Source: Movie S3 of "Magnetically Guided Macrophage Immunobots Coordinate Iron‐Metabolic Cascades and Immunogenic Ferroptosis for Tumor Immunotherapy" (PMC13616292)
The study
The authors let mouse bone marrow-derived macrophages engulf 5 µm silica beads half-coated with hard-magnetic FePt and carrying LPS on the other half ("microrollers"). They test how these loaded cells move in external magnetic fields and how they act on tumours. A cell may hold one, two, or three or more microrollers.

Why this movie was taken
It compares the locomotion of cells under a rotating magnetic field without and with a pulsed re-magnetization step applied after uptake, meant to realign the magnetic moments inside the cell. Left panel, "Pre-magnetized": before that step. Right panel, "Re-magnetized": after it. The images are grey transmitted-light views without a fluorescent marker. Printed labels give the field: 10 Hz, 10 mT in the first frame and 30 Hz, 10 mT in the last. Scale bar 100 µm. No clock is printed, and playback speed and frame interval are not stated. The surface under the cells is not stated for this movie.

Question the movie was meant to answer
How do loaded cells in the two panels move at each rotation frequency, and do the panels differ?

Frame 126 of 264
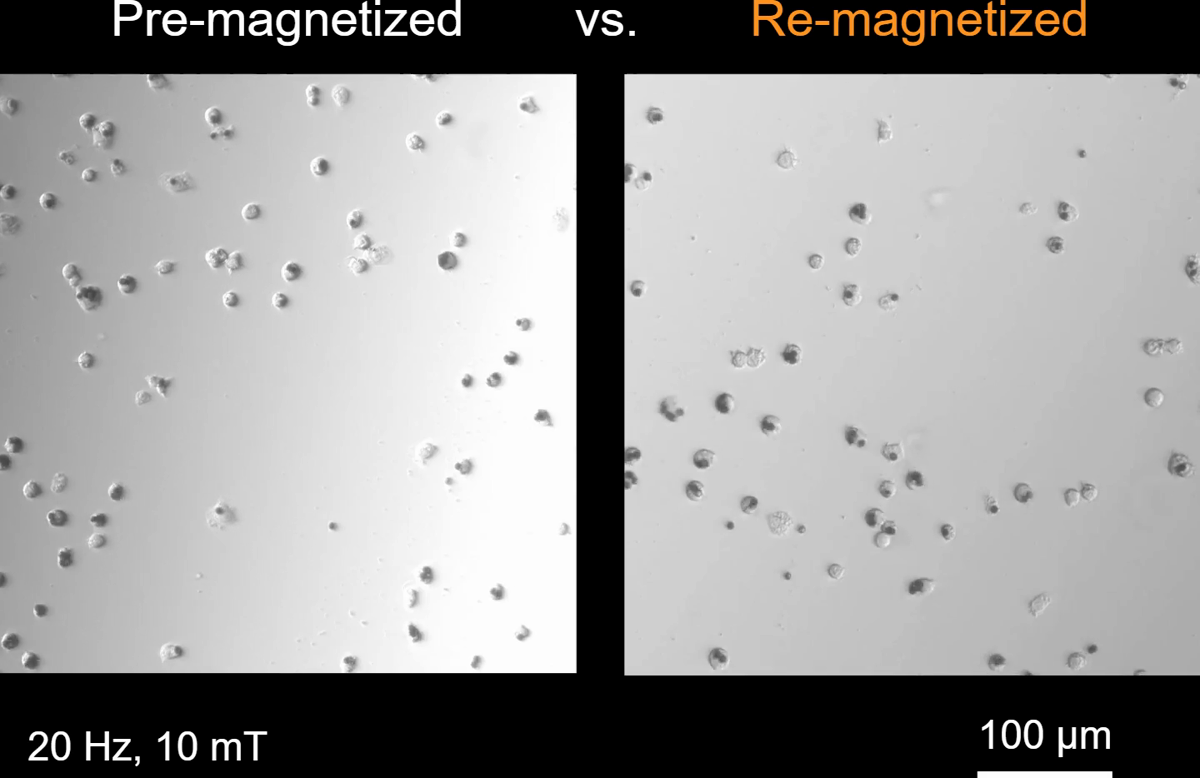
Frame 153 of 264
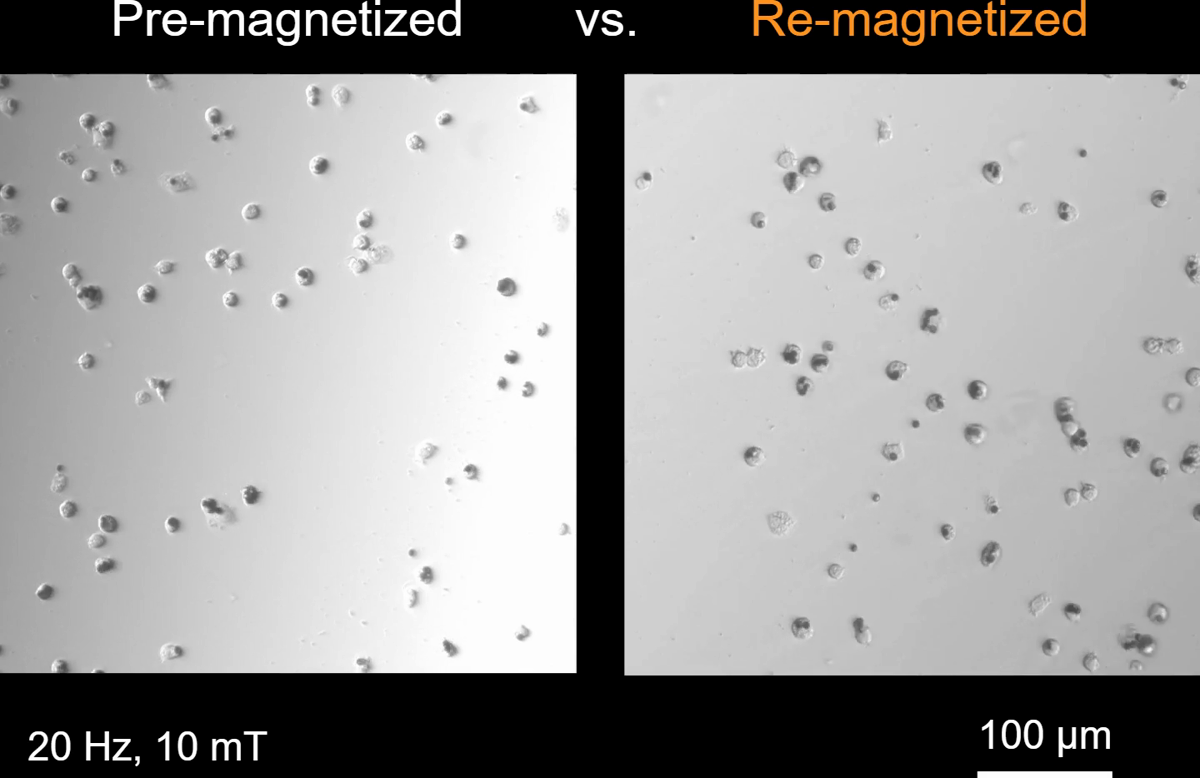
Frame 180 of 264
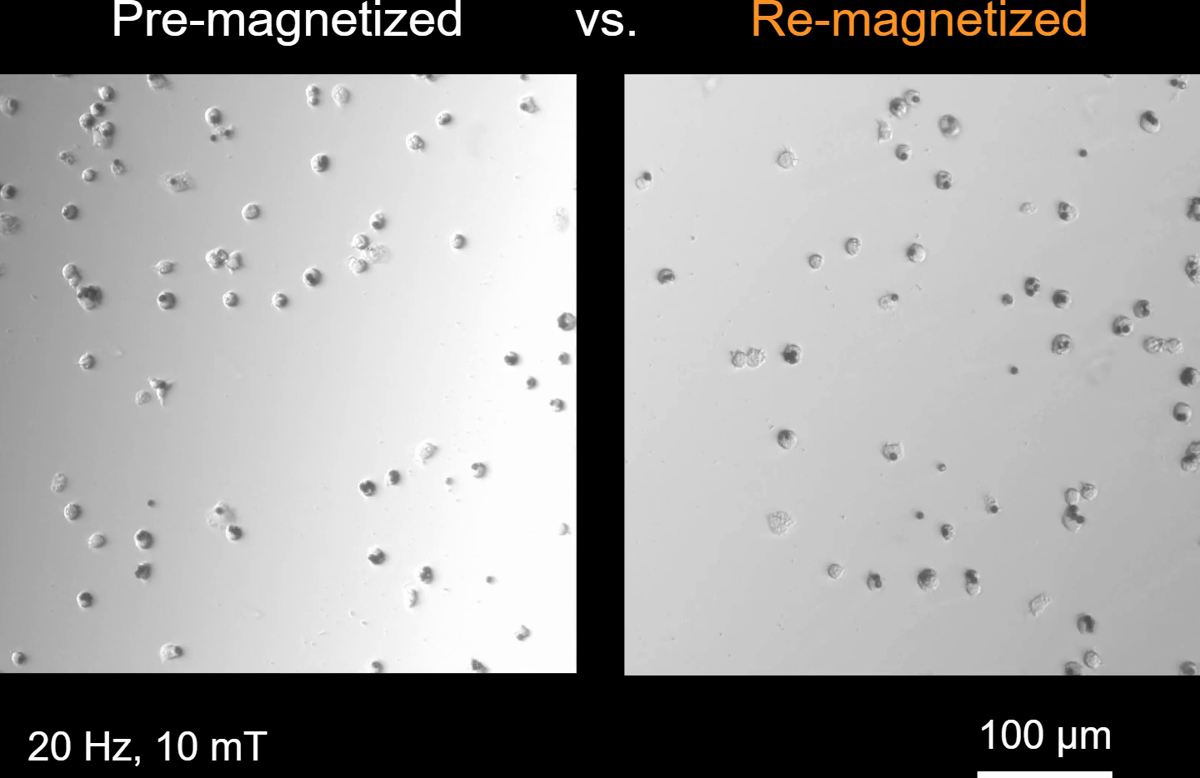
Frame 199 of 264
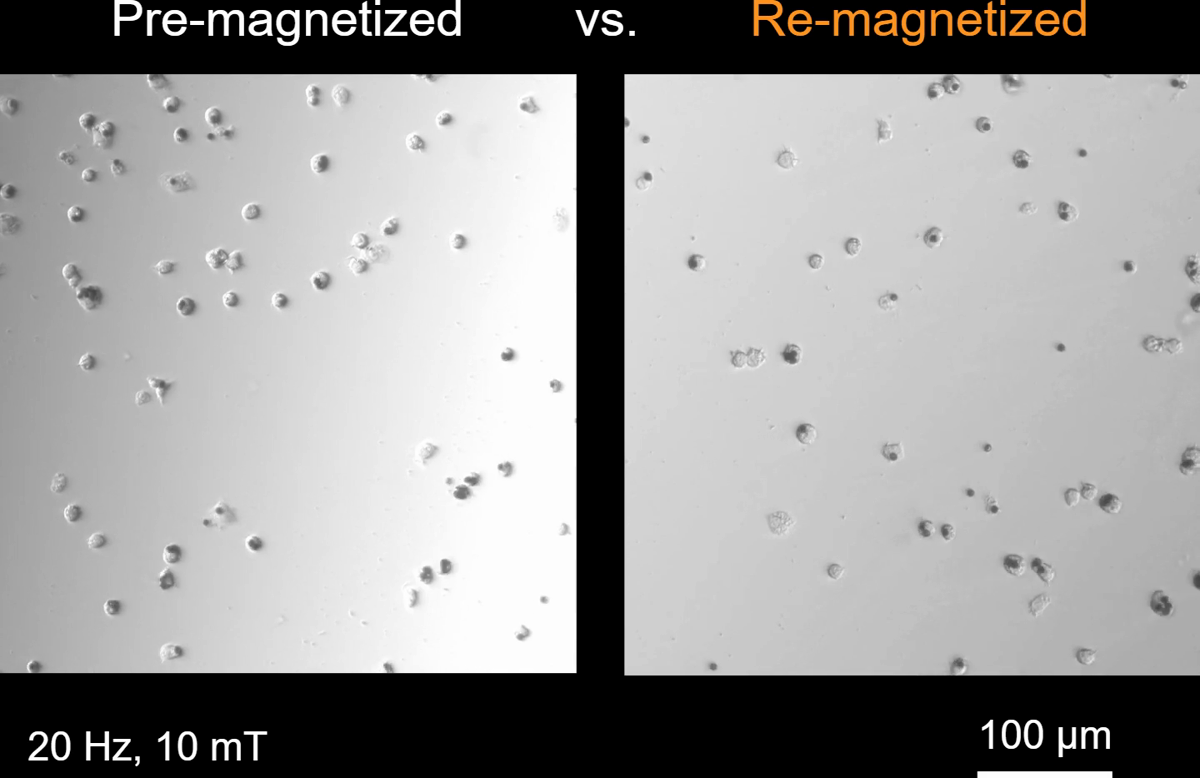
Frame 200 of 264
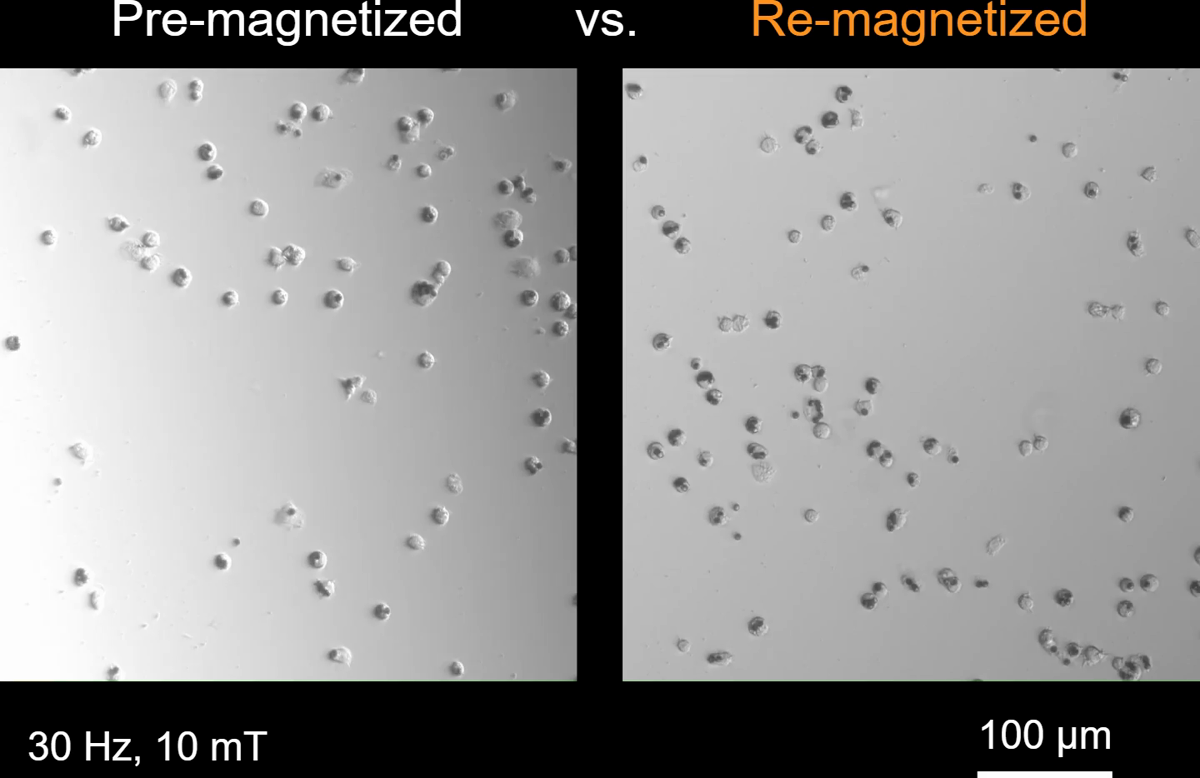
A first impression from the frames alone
The same identified cells slow from 20 to 30 Hz while free beads speed up. Seen: at least four loaded cells can be followed through the cut relative to anchored neighbours: a large round one, its ragged companion, a single round cell nearby and a cell in the upper row. By eye, each falls from about 0.6-1.2 µm per frame at 20 Hz to about 0.4-0.8 at 30 Hz; two of them drop by roughly half. A cell that skirts the flattened cell falls from about 2 to about 1 µm per frame. Free beads in the same panel rise from about 2 to about 3 µm per frame. The earlier notes compared populations whose members changed; this compares cells with themselves, with beads as an internal clock, so unknown playback speed matters less. Known: a body whose magnetic torque is too small for viscous drag loses step above a critical frequency and then slows. Inference: these cells cross their own step-out frequency between 20 and 30 Hz, while their beads would keep step if free. Adhesion growing with time, or a different response to the reversed rolling direction, could give the same result.

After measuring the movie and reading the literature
Weakly magnetized cells slip behind a faster field
Five matched bead-carrying macrophages in one movie roll about 25 to 50 per cent slower per frame at 30 than at 20 field turns per second while loose beads go faster, probably because the cells, which already seem out of step with the field at 20, slip further behind it.

Macrophages that have eaten hard-magnetic beads roll when a field rotates. If drag exceeds magnetic torque, the body slips behind the field. The first reader claimed that the same pre-magnetized cells slow from 20 to 30 Hz while free beads speed up.

The decisive tests are missing: the field never returns to 20 Hz, and rolling direction reverses between the clips. Cause is therefore untested.

What is seen holds up. The two clips show one field of view, flipped left-right (correlation 0.63 mirrored, 0.14 unmirrored), and anchored neighbours coincide. Tracking shows a fall in 5 of 5 clearly moving matched cells, to 0.49-0.73 of their earlier speed per frame; four identities are secure, the upper-row one less so. Of three near-stuck cells, two do not slow. Five bead tracks, three at 20 Hz and two at 30 Hz, rise about 1.2-1.3 fold. A changed frame interval alone cannot do both.

The explanation needs a cautious correction. Objects locked to the field should flicker at one shared rate. At 20 Hz none of the 5 matched cells has significant power at the line suggested by beads and fast cells; each peaks elsewhere. At 30 Hz 4 of 5 are off-line and one has no clear peak. Apparent rotation falls in 4 of 4 readable cells. I infer that these cells were already slipping at 20 Hz and slipped further at 30 Hz, instead of crossing their limit in between.

Several results weaken this. The 20 Hz line is weak and was defined from the same fast objects. Two cells peak near its aliased double. One cell at 30 Hz also carries power at the line. Slip theory predicts ratios of 0.38-0.67: four of five speeds fit, but only two of four rotation rates. In the re-magnetized panel 10 of 14 tracks share a line at 20 Hz, but only 8 of 24 at 30 Hz. Camera timing is unknown.

Growing adhesion fits poorly, as 3 of 5 cells speed up during the 30 Hz clip. A direction effect remains possible.

The source paper already reports a population step-out near 20 Hz before re-magnetization. Its Figs 2 and 3 could not be viewed; supplement pages 4-6 were. The nearest outside paper, on bead-carrying red blood cells, shows the same principle. What is left is a small refinement from one field of view, the same-cell comparison and a hint of unlocked cells at 20 Hz, not a new phenomenon.

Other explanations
1. Adhesion growing with time (about 10%). Test needed, return to 20 Hz, is absent. Against: 3 of 5 matched cells (large, ragged, lower) speed up within the 30 Hz clip (0.30 to 0.82, 0.74 to 0.93, 0.63 to 0.75); the upper-row cell rises then levels off, the skirting cell falls slightly (1.12 to 0.92). For: one near-stuck cell stops.

2. Response to reversed rolling direction (about 10% as main cause). Reversal is real and fully confounded with frequency. Beads speed up under the same reversal.

3. Changed frame interval (under 5% as sole cause): cannot slow cells and speed beads together; does scale the effect.

4. Mismatched individuals: under 5% for the four lower cells, about 15% for the upper-row cell.

5. Lower rolling efficiency at constant rotation (about 10%). Against: apparent rotation falls in 4 of 4 readable cells, subject to aliasing.

6. Refinement wrong: cells locked at 20 Hz, with the spectral peaks being harmonics or aliases (about 35%). Most plausible for the large and upper-row cells, least for ragged, lower and skirting.
These shares overlap and do not sum to 100%.

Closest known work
PMC13616292 (source, opened): same cells and field; population step-out near 20 Hz. Left over: same-cell comparison and per-cell rotation.
PMC10591291 (opened; nearest outside paper): red blood cells with 1-3 magnetic beads in a 10 mT rotating field rotate more slowly above a critical frequency, which varies with bead number. Same principle; different cell, external beads, up to 7 Hz. Left over: engulfed hard-magnetic beads, and the same cell compared at two frequencies.
PMC10290129 (opened): 5-50 µm Janus microrollers, no speed decrease up to 80 Hz. Agrees with the free beads.
PMC11630648, PMC4264372, PMC4753417: search abstracts only, not opened.

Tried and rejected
Bead speed as an exact linear clock: rejected (gain only 1.2-1.3; S1 sparse). True frame intervals from aliased lines: several solutions fit; unresolved. The panels share no common line at 20 Hz (0.43 pre, 0.333 re), so they were probably not sampled alike. Following cells from 10 Hz: overlap exists (244 px shift) but no secure match. Frame-to-frame wobble as evidence of slip: rejected, beads show it too. Near-stuck cells as slowed: rejected. S1 tracking at 40-80 Hz: too few moving tracks. My first count, 11 of 14 re-magnetized tracks on one line without a significance test, is replaced by 10 of 14 with one.

